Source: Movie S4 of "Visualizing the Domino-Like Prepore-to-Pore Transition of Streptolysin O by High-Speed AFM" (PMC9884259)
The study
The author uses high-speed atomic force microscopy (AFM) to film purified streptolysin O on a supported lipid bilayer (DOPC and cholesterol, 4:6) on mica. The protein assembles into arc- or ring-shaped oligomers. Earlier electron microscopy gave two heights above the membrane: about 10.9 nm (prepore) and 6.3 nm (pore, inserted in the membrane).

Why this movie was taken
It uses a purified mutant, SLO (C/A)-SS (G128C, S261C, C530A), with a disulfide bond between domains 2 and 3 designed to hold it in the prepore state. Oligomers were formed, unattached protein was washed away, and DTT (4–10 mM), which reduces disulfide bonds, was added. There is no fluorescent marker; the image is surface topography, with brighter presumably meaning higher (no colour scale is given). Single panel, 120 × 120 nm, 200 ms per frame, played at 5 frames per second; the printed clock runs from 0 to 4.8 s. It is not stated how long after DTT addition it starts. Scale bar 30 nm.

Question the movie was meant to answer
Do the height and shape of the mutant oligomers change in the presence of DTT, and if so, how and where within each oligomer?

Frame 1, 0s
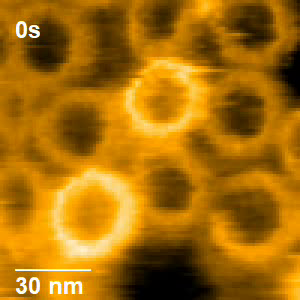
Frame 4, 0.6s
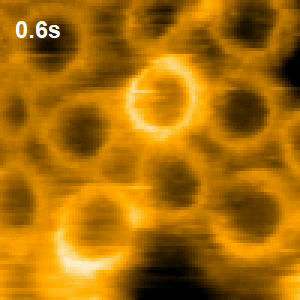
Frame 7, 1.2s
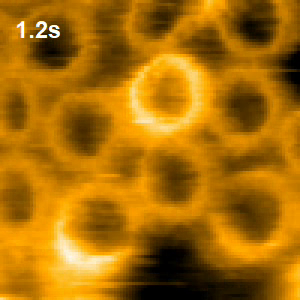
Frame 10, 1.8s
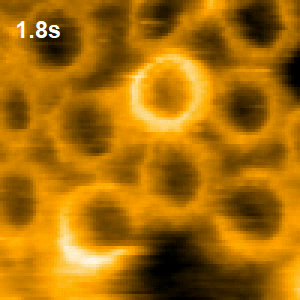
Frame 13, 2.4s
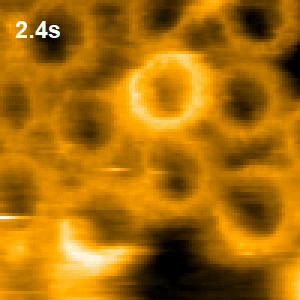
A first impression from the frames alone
Collapse seems to travel around both rings in the same rotational sense, from one end only. Seen: in the first ring the lower-right flank drops by 0.2 s, then the top by 0.4 s, then the left side by 0.6 s. The later small loss at 2.4-2.6 s is again at the upper end of the surviving left arm. The crescent end on the other side of the starting gap hardly retreats. In the second ring the left and lower walls are low by 3.8 s, the right by 4 s and the top by 4.6 s. The upper-left end, on the other side of the starting gap, survives to 4.8 s. Both sequences run counterclockwise as displayed, with one moving and one nearly static boundary. Established: subunits in a ring join head to tail, so their two side faces differ and all rings on one membrane should share handedness. Inference: a lowered subunit may destabilise the neighbour on one face more than on the other. The isolated tall spot on the first ring's right side is an exception. Two rings can agree by chance, and scan direction may bias the order.

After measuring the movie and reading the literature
No fixed direction of toxin ring collapse shown
One of two toxin rings clearly sinks into the membrane counterclockwise and the other only roughly so, but a ring in another movie goes clockwise and the paper itself counted 6 rings one way and 8 the other, so no fixed direction is shown.

The test that matters came out against the claim. A fixed sense of collapse needs a count over many rings. The source paper made it for wild-type streptolysin O: of 22 cut rings followed over several frames, 6 went from one end, 8 from the other, 7 from both and 1 from the middle, and the text calls clockwise (0.45) and counterclockwise (0.55) similar. For the DTT-released mutant filmed here no such count is published, and reversing the scan axes cannot be done from the files.

Streptolysin O stands tall as a prepore and drops by several nanometres on insertion. In this movie two tall rings open and then lower around the circle. The first reader saw both run counterclockwise from one end only, and suggested a polar interface that passes the collapse more easily one way.

One of the two rings clearly fits. The second ring is tall at 3.6 s; by 3.8 s its left and bottom are low; by 4.0 s its right; by 4.8 s only an upper-left patch remains, next to an end that hardly moves. Left and right walls differ on the same image rows, so it is not one scan-line jump. The first half ring went within a single frame, so its order is unseen.

The first ring fits only roughly. Its upper boundary does move counterclockwise, but a patch beside the break stays raised after the top has gone, a faint dip inside the arc is present early, and the end described as static reads 330, 290, 255 and then 300-310 degrees. The late loss is within that scatter.

Of five other movies opened, one has a cut ring whose sense can be read. It is wild type and runs clockwise. So the readable cut rings are one clear and one rough counterclockwise against one clockwise. Without bias, two rings agree half the time.

My reading has limits too. Eight of 14 has a 95% interval of 0.29 to 0.82, so a moderate bias is not excluded, and a mutant-only bias is open. The cause of the agreement is untested; uneven disulfide reduction, neighbours and tip effects remain possible.

The one-way chain reaction is reported for these same rings. The nearest other paper opened, on perforin-2, describes breakage and clockwise propagation with an asymmetric interface, so the idea is not new either. Only a direction count for the mutant is left.

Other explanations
(1) Fixed or moderate handed preference from the polar interface, in WT or only in the mutant: about 5%. For: ring 2 clear, ring 1 compatible; perforin-2 goes clockwise. Against: S1 clockwise, 6:8 and 7 of 22 bidirectional.
(2) Scan or tip bias sets the order: about 4%. Against: different heights on the same rows in ring 2; the last surviving part is at the bottom in ring 1 but the top in ring 2. The test (reversed or rotated scan) cannot be run and Methods give no scan direction.
(3) Local differences set the order, such as uneven disulfide reduction (author's estimate about 50% of subunits at 3-10 min) or contact with neighbours or the dark gap: about 6% as the cause of the agreement. It could account for ring 1's skipped patch and lasting crescent; untested.

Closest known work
PMC9884259 (source paper, opened): same movie, same one-directional propagation from a cut end; already counts sense for WT SLO (6 and 8 of 14) and reports no preference. Left over: no sense count for the DTT-treated mutant.
PMC9418332 (perforin-2 by HS-AFM; passages opened): ring breakage followed by processive clockwise propagation, explained by an asymmetric interface, suggested to be perhaps general for MACPF/CDC. Same kind of mechanism as proposed here; differs in protein, 16-mer, acid trigger and a reported fixed sense. The proposed idea is therefore not new.
PMC4714976 (perfringolysin O compression; seen in search a check, not opened).

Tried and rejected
First centring of ring 2 started from a wrong place, redone in a check. Registering ring 1 on a neighbour's dark centre jittered by up to about 9 px, so it was re-centred on hand-read pore centres with a +/-4 px jitter; hand reading remains a source of error. Frames after 13 near the dark gap are streak-contaminated and not used. An early reading that ring 1's other end truly recedes was dropped: it reverses by frame 7. S2 saturates (764) and S7 frame 7 has a display change. Mid-arc start in ring 1 is possible but not shown.

